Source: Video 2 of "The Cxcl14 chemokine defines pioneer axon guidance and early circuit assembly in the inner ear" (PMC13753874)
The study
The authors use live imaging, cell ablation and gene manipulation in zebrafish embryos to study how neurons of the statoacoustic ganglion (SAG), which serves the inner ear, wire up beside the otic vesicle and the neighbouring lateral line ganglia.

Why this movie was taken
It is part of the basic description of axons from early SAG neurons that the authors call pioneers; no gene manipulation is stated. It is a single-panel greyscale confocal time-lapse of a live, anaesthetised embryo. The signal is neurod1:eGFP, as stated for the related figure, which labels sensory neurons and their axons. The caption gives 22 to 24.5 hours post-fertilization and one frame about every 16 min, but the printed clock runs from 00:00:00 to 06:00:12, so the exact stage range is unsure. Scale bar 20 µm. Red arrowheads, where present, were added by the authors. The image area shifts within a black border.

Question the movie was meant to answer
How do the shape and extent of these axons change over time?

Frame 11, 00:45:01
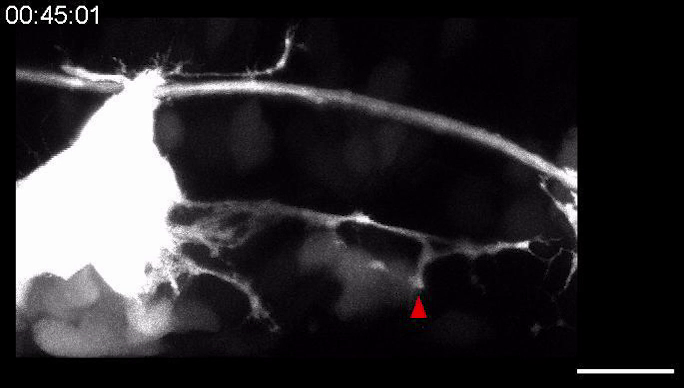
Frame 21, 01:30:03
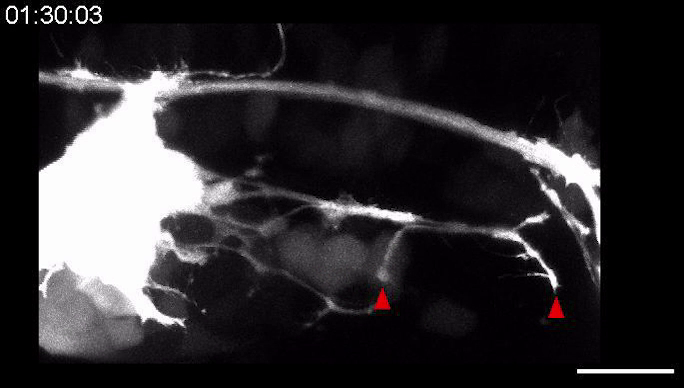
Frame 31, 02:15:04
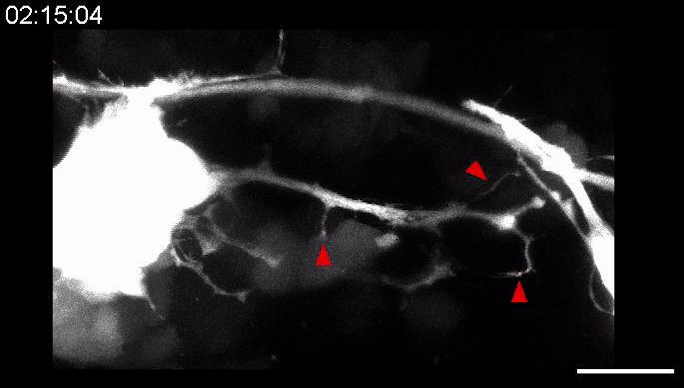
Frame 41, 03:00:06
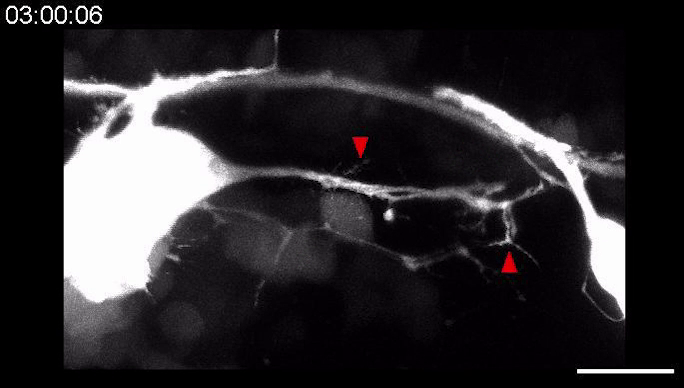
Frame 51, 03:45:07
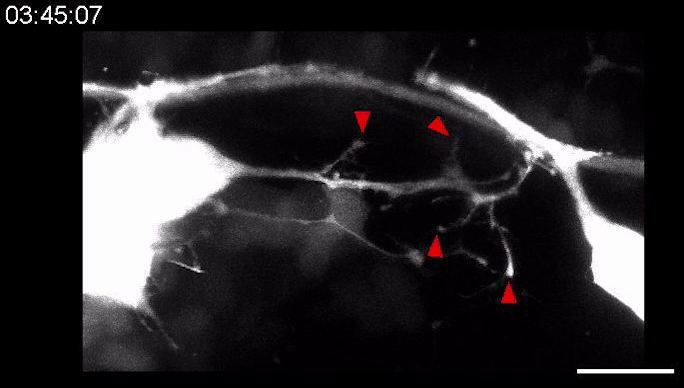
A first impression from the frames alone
A lasting branch-forming hot spot on the trunk, opposite the cell that touches it. Seen: the trunk has a thickened or spiky patch above the weakly labelled cell from about 00:30-01:00. From 03:00 to 06:00, tract-facing branches arise, retract and re-form at nearly this site (03:15-04:15, low stubs at 04:30, new filopodia 04:45-06:00). The branches turn over while their origin keeps its place beside the cell. Established: local signals, adhesion and stalled mitochondria or microtubule gaps can set axon branch points in other neurons. Inference: the abutting cell, probably a neuroblast, may mark a branching site on the axon, or the axon's branch point may capture the cell. The notes treat these branches as independent explorations.

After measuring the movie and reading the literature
One stretch of a pioneer axon keeps branching
In one zebrafish embryo, side branches of an early inner-ear axon bundle kept coming from one slowly drifting stretch of its shaft, but this began before the neighbouring cell was pressed against it, and whether the cell has any part in it could not be tested.

The tests that would decide what marks this site cannot be run on this movie: depth, single-axon identity, and removal of the cell. What follows concerns one axon bundle in one embryo.

The pioneer axon in Video 2 throws out side branches as it explores. The first reader proposed a lasting branching site on its shaft, marked by a weakly labelled cell touching its underside.

The clustering largely holds. Among 25 distinct images, 23 could be traced, and tract-facing protrusions fall in one drifting 6 µm stretch in 18 of 23, more than in any of 400 random shifts. It is not only one late branch: the early images alone give 7 of 10, p=0.014. Against this, a fixed position fails (p=0.11), a wider early window is borderline (p=0.051), and the centre moves between halves. Without a fixed mark on the axon, I cannot show that the early and late sites are the same.

The details need changing. The base wanders 2.7-9.6 µm from the cell's distal edge. From 02:45 a process or stub is visible in 14 of 14 images. This may be one collateral shortening and regrowing with extra filopodia, rather than repeated new births. Processes also go downward, and other stretches branch too.

The cell explanation is unsupported rather than disproved. A dark gap lies between trunk and cell at mid-site until 03:15, yet the patch is there by 00:45 and protrusions are detected from 00:30. Base and cell edge do not move together, though with 14 images the interval is wide (r=-0.30, -0.72 to 0.27). In the cell's favour, a thin bridge reaches it from 00:30. In Video 1, across 19 distinct images, there is no lasting tract-facing branch, but one transient fork starts at a cell border. The images are projections, so true contact cannot be judged.

My reading, by inference, is a branch zone of the axon bundle where fascicles join. Paused follower axons are a fair alternative.

The paper reports transient perpendicular branches and compares them with other systems; the passages read do not analyse their origins. Its figures could not be opened. The nearest work opened, on Xenopus retinal axons, describes repeated partial retraction and extension, and several filopodia from one site. What remains new is a clustering count in one embryo. Single-axon 3D imaging every 1-2 min, and cell removal, would settle the cause.

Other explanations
- Abutting cell marks the site (about 17%). For: base within one cell width; early bridge at frame 8; in Video 1 the single fork starts beside a cell. Against: after removing linear drift, base and cell edge do not move together (r=-0.30, 95% CI -0.72 to 0.27; step-to-step r=0.27, CI -0.33 to 0.71; n=14). These intervals are wide, so this is absence of support, not disproof. The patch precedes close apposition; by frames 75-81 the base is 6-8 µm from the distal edge, over merged cells.
- Branch site captures the cell (about 8%). For: ventral processes reach onto and between cells at frames 25-35. Against: general advance of neuroblasts along the axon suffices.
- Paused follower axons or growth cones, so branches come from different axons (about 15%). For: bright spindle at frames 18-28, several fascicles. Against: the patch does not travel onward. Needs single-axon label.
- Projection coincidence (about 5% as the whole account). Methods: maximum projections of the whole z-stack or specific slices, z-step 1 µm. It weakens every contact claim but does not explain clustering along the trunk.

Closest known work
- PMC5563073 (opened, passages), nearest. Xenopus retinal axons in vivo. Same: 're-emergence at the same sites' rarely observed, but 'repeated cycles of partial retraction and extension' often seen, and multiple filopodia in different directions from one docking site. Differs: neuron, single-axon resolution, minutes not hours, RNA docking tested.
- PMC3121664 (opened, passages), zebrafish Rohon-Beard axons: transient shaft filopodia, interstitial branches with F-actin build-up. Differs: trunk neuron, no neuroblasts.
- PMC3549987 (opened, passages), zebrafish motor axons: short-lived protrusions, spatially restricted collaterals. Differs: distal target field.
- PMC10651105 (opened, passages), same group: SAG pioneers guide neuroblasts; nothing on axon branch sites in the passages seen.
- PMC13753874 (source, passages): transient perpendicular branches.
Left as new: only a count showing clustered origins on one SAG pioneer bundle in one embryo.

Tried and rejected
- Fixed-position hot spot over the whole movie: block p=0.11.
- My first reading of Video 1 as having no branch by the cells came from sampled frames. All 19 distinct images from frame 45 show one transient fork starting at a cell border, so I withdrew it.
- Smaller spread relative to the cell edge (2.1 µm) than in image coordinates (3.3 µm) looked like tethering, but the base with linear drift removed has SD 1.8 µm.
- Base against distal node, detrended r=-0.47, p=0.09: no tie to that landmark either.
- A lasting tract-directed process in Video 3 could be a later form, but its origin is hidden by the saturated ganglion.

